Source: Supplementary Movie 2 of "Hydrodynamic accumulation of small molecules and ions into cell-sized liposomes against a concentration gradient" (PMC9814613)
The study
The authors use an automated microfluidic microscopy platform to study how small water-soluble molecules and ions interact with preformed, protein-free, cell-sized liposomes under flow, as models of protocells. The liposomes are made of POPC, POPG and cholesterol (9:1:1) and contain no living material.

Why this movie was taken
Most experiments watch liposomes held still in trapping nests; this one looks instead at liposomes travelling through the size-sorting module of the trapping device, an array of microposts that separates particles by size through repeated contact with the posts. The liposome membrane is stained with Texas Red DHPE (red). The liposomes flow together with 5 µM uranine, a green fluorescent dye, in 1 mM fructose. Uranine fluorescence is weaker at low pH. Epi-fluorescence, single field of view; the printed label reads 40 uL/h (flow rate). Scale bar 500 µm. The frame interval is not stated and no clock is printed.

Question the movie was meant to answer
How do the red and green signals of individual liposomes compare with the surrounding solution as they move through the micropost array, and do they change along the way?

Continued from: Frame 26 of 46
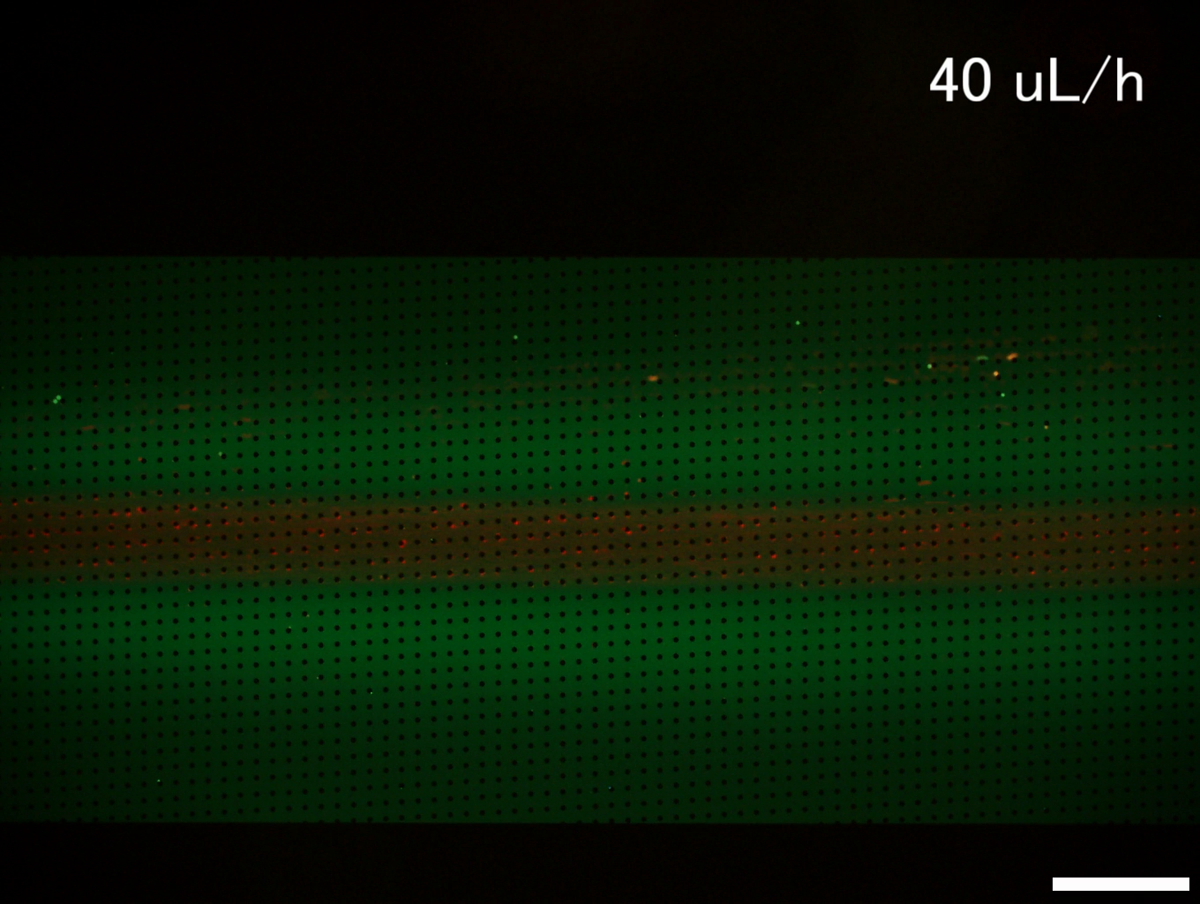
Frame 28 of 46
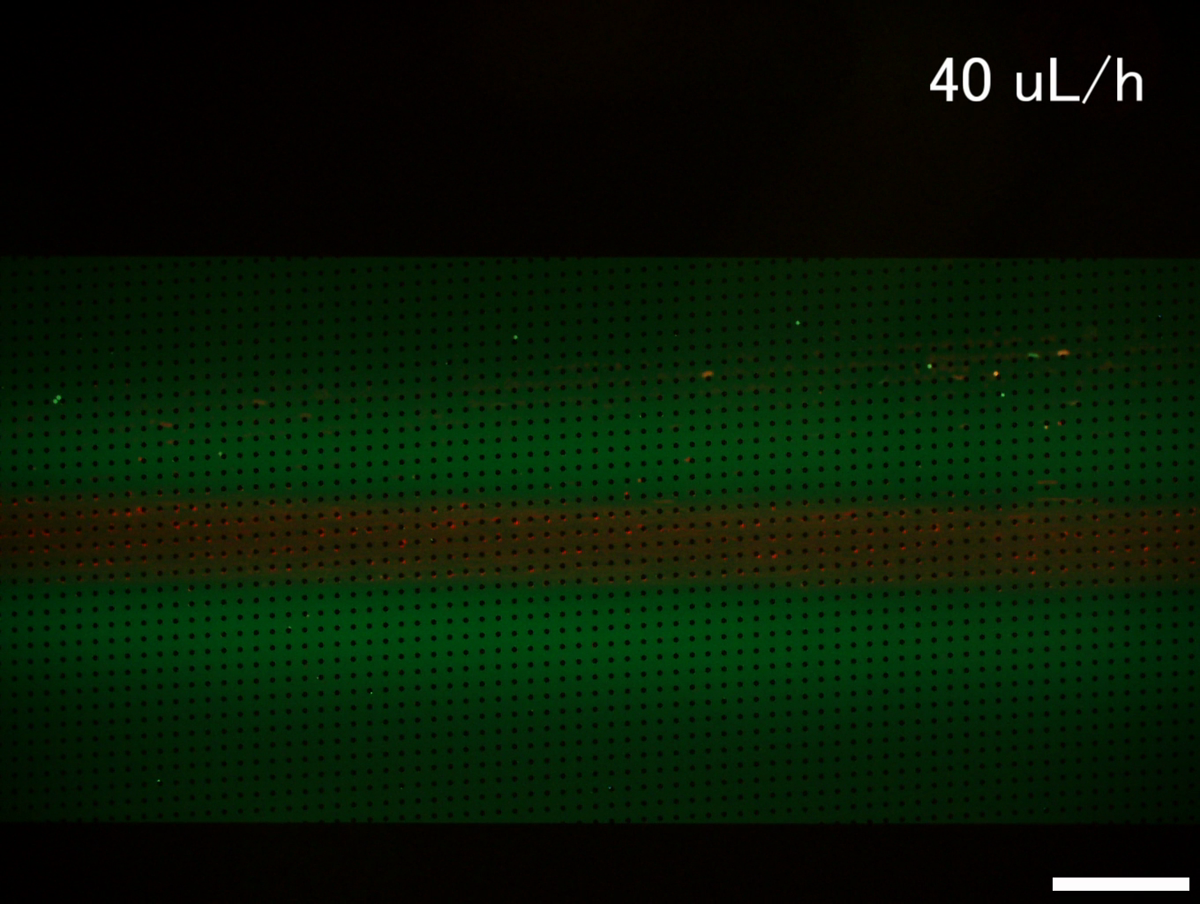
Post contacts keep deflecting the outer liposomes, and the two freed fragments now travel in single file at equal speed. Their gap stops widening, holding at about 95–110 µm while both advance about 185 µm. In the leading fragment Texas Red and uranine fall on the same streak, and the trailing one also has faint Texas Red exactly under its uranine, so they are two particles in the same lane rather than one body caught at two moments. Similar post drag would explain the shared speed, now that both are clear of the adhesion site. Neither shows a clear gain or loss of dye.

A bright Texas Red liposome upstream advances about 200 µm and shifts outward some 15 µm, carrying its uranine, about 60% above the solution, on the same streak. Just outside the small-lipid stream, the leading cluster leaves its bumping path and glides about 450 µm along a straight line as a long streak. Its neighbour runs still farther, about 0.6 mm, undeflected. Both are probably following the streamlines for a time. A compact liposome upstream of them advances about 230 µm with a slight outward shift.

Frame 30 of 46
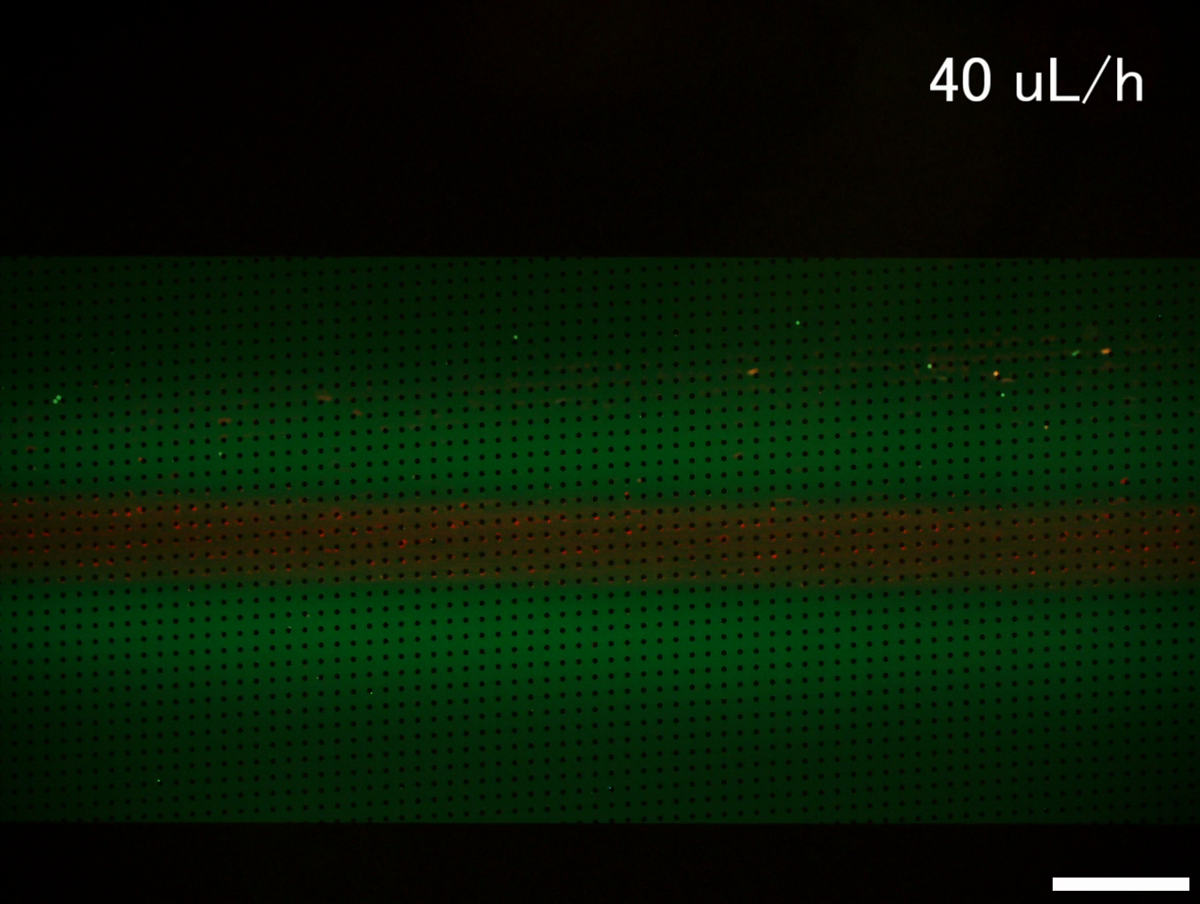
The two freed fragments keep travelling as a matched pair. Each advances about 155 µm and they stay about 110 µm apart, although the first step is only about 60 µm. A Texas Red-labelled liposome upstream shows the same short then long step, so flow or frame timing probably varied. Each fragment carries its own two labels at the same spot, which keeps them distinct particles that happen to move at equal speed, probably through the same lane and the same post contacts.

Other outer liposomes advance about 165–230 µm and shift outward roughly 10–20 µm, so bumping continues. One passes close to the bright adhered particle without dislodging it. At the small-lipid stream's edge, one streak covers about 450 µm undeflected, while the gliding cluster slows again, advancing about 280 µm and becoming compact near a post. The brightest outer liposome stands about 65–70% above the surrounding uranine, compared with about 50% in frame 24, so its gain continues, slowly enough to be hard to see over any two frames.

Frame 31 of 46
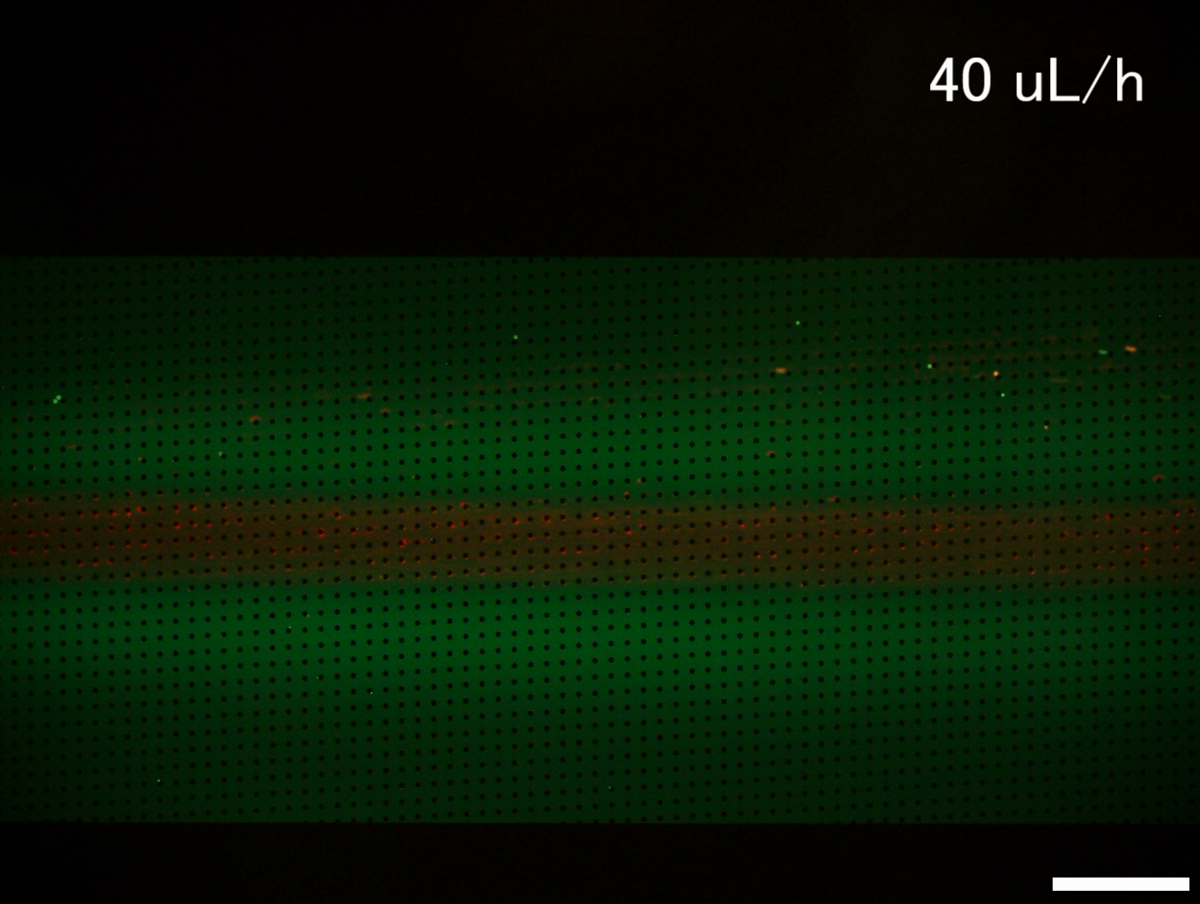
Flow carries the liposomes another step while the posts keep deflecting the outer ones. The freed fragments still move in file: the Texas Red-rich leader advances about 90 µm and the uranine-weighted follower about 100 µm, leaving them some 100 µm apart. The follower now sits close to where the leader was one frame earlier only because the gap and the step happen to be similar; each still carries both labels together.

Most other outer liposomes advance about 100–145 µm and shift outward 10 µm or less. A fainter Texas Red streak beside the adhered particle covers about 190 µm without deflecting, perhaps because it is small enough to follow the streamlines. At the small-lipid stream's edge, the leading cluster advances about 120 µm, shifting outward 10–15 µm as its streak arches over a post, probably riding around it. A fast object well upstream of it shortens from a streak to a more compact spot after about 180 µm, probably slowed by a post. No travelling liposome visibly gains or loses uranine within this single step, and the central stream stays dye-poor.

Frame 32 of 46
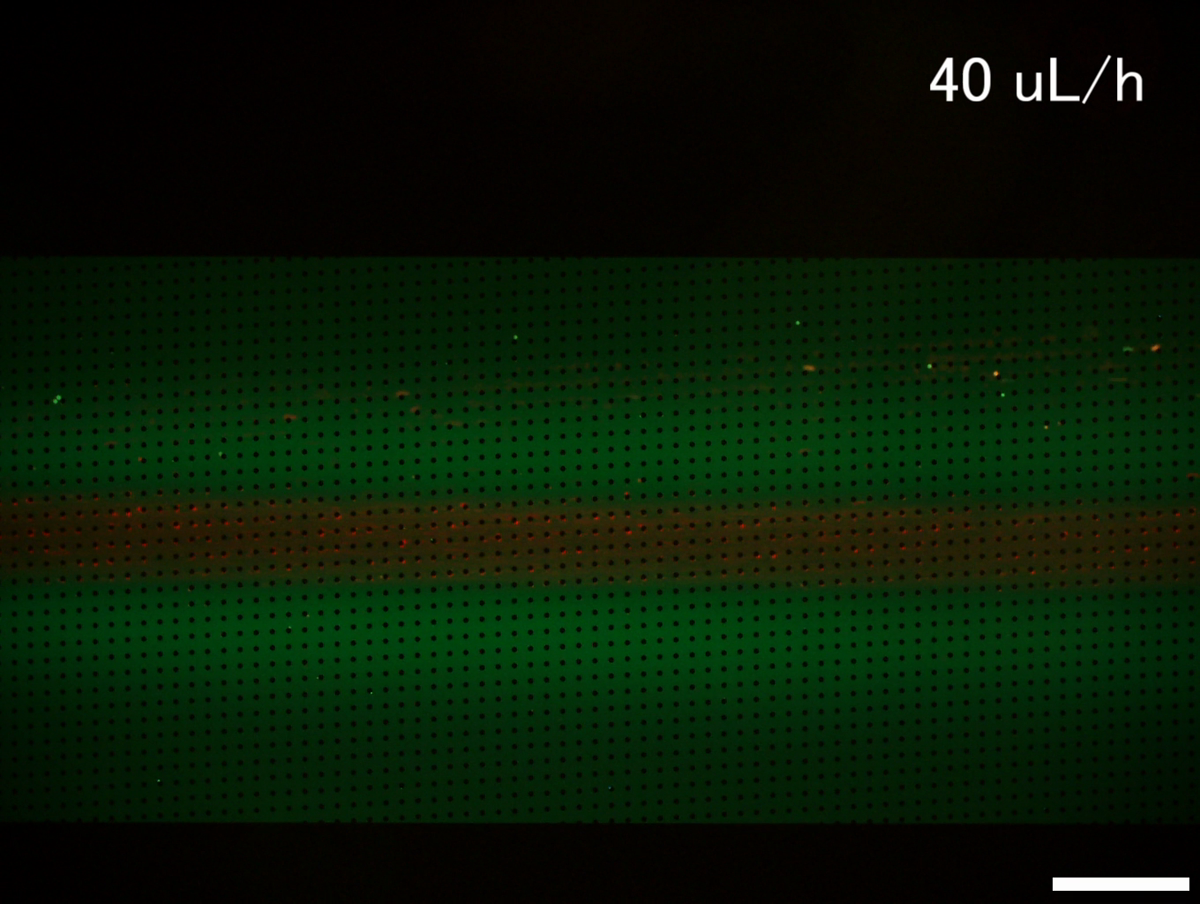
Bumping continues at a fairly even pace, and the freed fragments again move together. Both advance about 90 µm and stay about 100 µm apart, each with Texas Red and uranine on the same spot, as two particles sharing a lane would. The shared pace and constant spacing suggest that their earlier difference in speed came from the break-up itself or from uneven first contacts with posts.

Several other outer liposomes advance about 100–140 µm and shift outward 10 µm or less. The fainter undeflected streak covers about 215 µm, consistent with a particle small enough to follow the streamlines. It now looks more weighted toward uranine, but it is too dim and smeared to count as uptake.

At the small-lipid stream's edge, the leading cluster advances about 120 µm to the end of the field. The fast object well upstream of it lengthens into a streak and dips slightly inward, as if slipping past a post. No travelling liposome visibly gains or loses uranine within this single step.

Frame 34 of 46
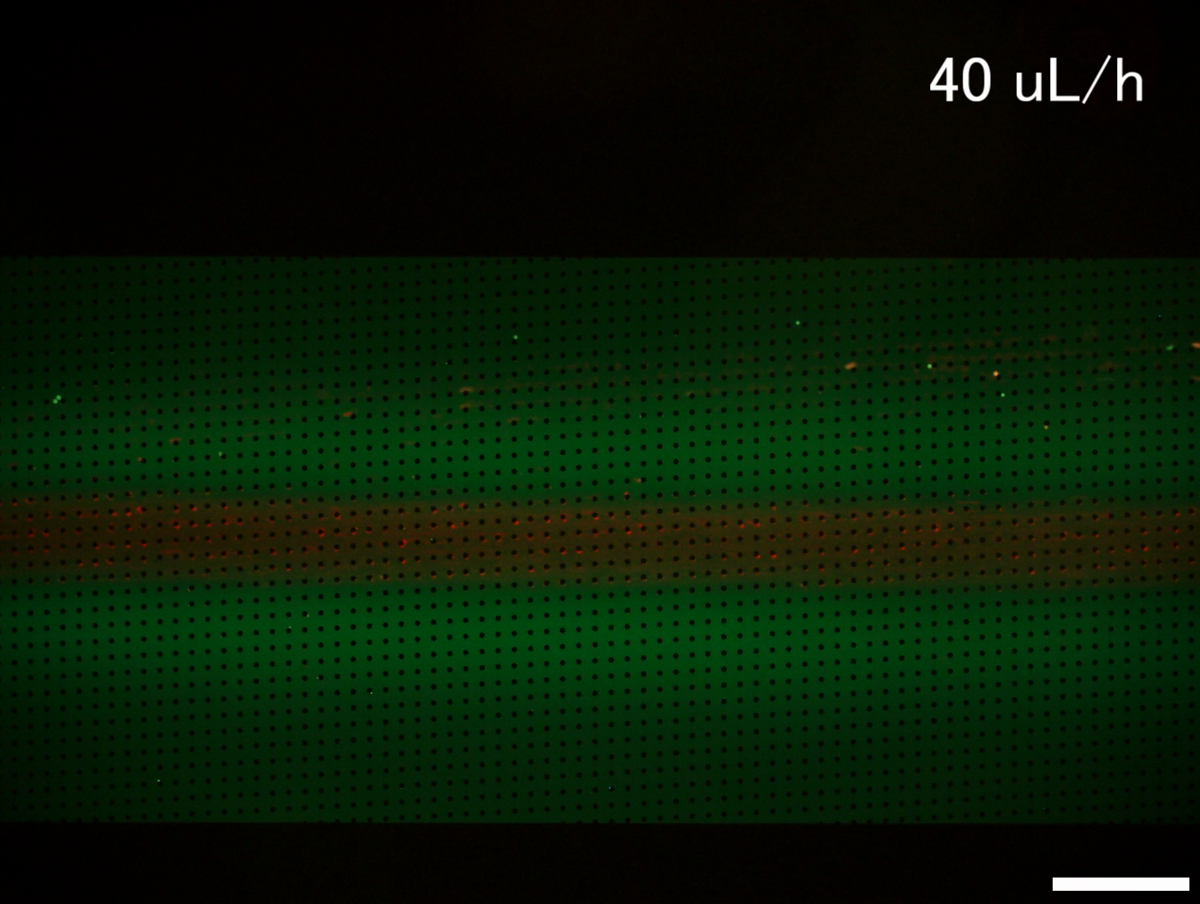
The flow still carries the outer liposomes past the posts in small bumps, and the uneven pace is shared between them. Most of those I can follow make a short step and then one about half again as long. Upstream liposomes total about 215–235 µm, while the bright one near the adhered particles totals about 155 µm, each shifting outward roughly 10–15 µm. That common rhythm points to flow rate or frame timing rather than individual snagging. The persistent slowness of some is more likely size-related drag at the posts, though slower local flow could also contribute.

The freed fragments follow the same rhythm, keeping their gap near 100 µm as the leader reaches the end of the field with its uranine still on it.

A faint streak along the small-lipid stream's edge covers about 400 µm undeflected. The bright, slow liposome now stands about 80% above the surrounding uranine, compared with some 20% in frame 13, and a faster outer one upstream has risen from level with the solution to about 25% above it since entering. Both gains accumulated while the local solution stayed nearly constant, so the dye signal of the liposomes themselves has risen.

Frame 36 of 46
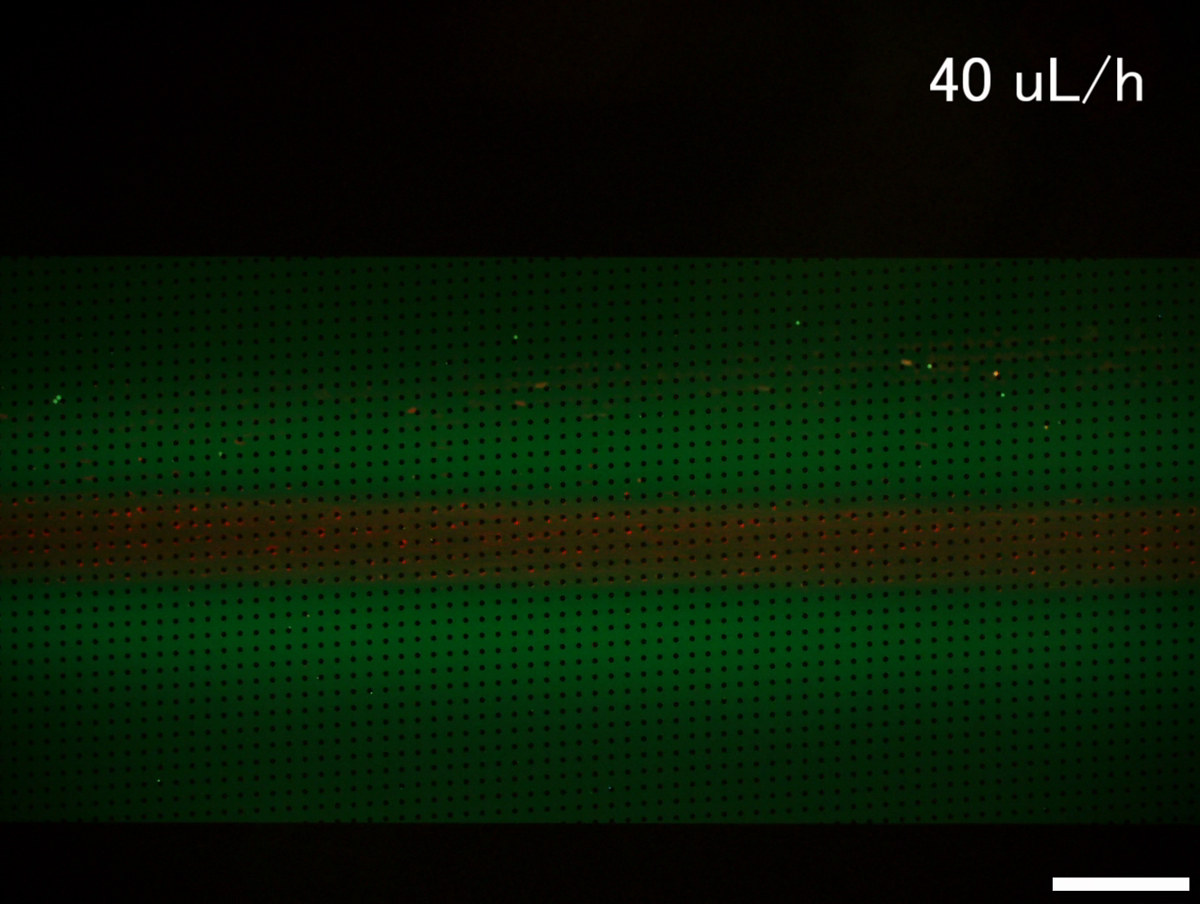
The posts now hold the outer liposomes to an even pace, yet they still advance at different speeds. In both steps each covers about half its total distance, so the short-then-long rhythm has lapsed, which fits uneven frame timing or flow rather than post contact. Two Texas Red-labelled liposomes that began side by side, about one post row apart, are the most telling. The outer one advances about 260 µm and the inner about 195 µm, leaving them some 70 µm apart along the flow. Local flow should be similar in neighbouring rows, so unequal drag at the posts, perhaps from size or deformability, now looks more likely. Tracked outer liposomes still shift outward by roughly 10–20 µm.

The same pair differs in dye: the outer stands about 25–30% above the surrounding uranine and the inner about 10%, so dye signal depends on the liposome or its history and not only on the lane. The freed fragments have left the field without visibly releasing dye. A faint streak beside the outer liposomes looks more uranine-weighted, but is too dim and smeared to show uptake. The central stream remains dye-poor.

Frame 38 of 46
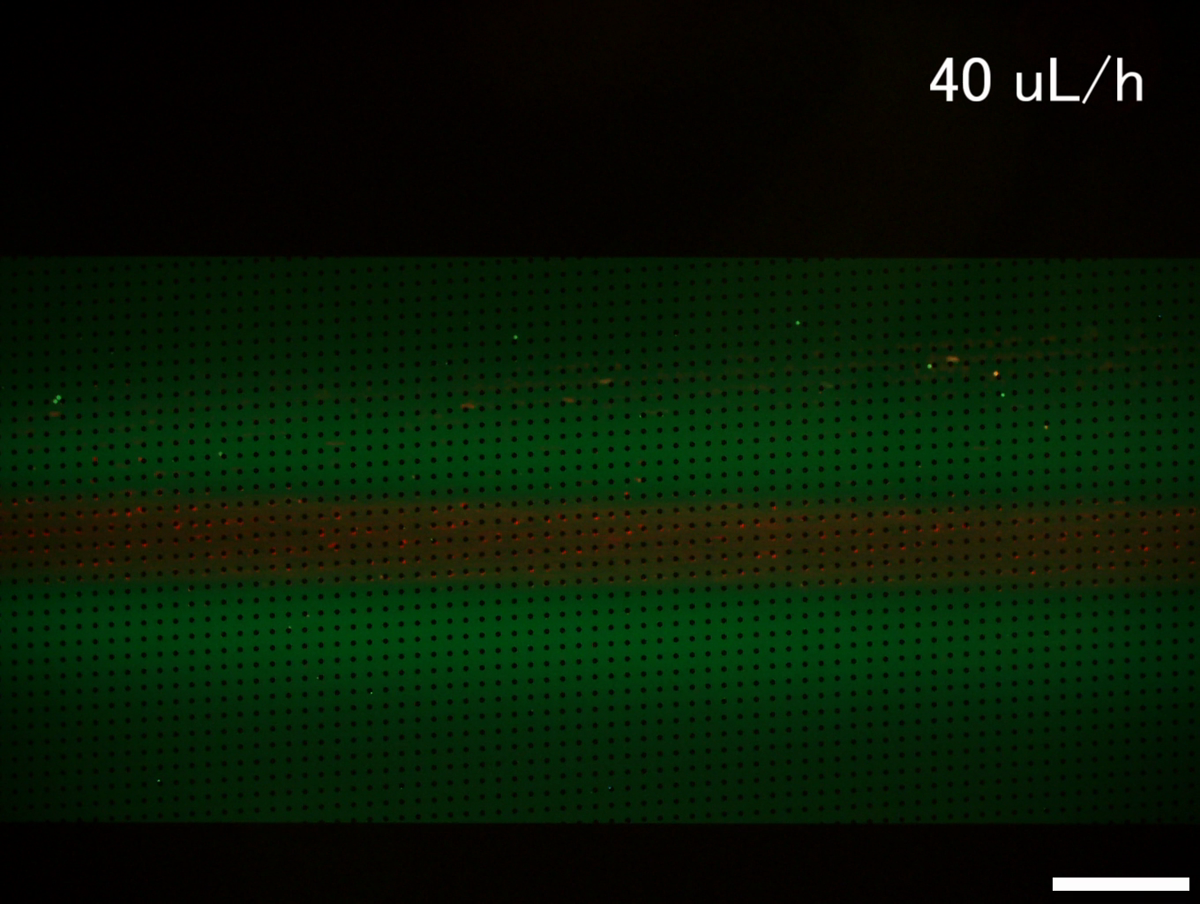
The posts keep separating liposomes by speed as well as by sideways displacement. Of the two Texas Red-labelled liposomes that began side by side, the outer advances about 235 µm and the inner about 180 µm, widening their gap from roughly 75 to 130 µm. The speed ratio, near 1.3, matches the previous interval, so the difference persists across many posts. That supports a fixed property such as size or deformability over chance snagging, although neither was measured. The short-then-long rhythm has returned in all the outer liposomes I can follow, again pointing to uneven flow or frame timing. They shift outward about 10–20 µm.

A liposome nearer the small-lipid stream stretches from a compact spot into a faint streak and covers about 350 µm undeflected, probably following the streamlines. The bright, dye-rich liposome advances about 165 µm past an adhered uranine-bright particle, neither dislodging it nor visibly acquiring its dye: it stands about 80–90% above the solution both before and after. Its uranine therefore built up gradually, before this encounter, rather than by picking up debris. The pair's outer member edges up to about a third above the solution.

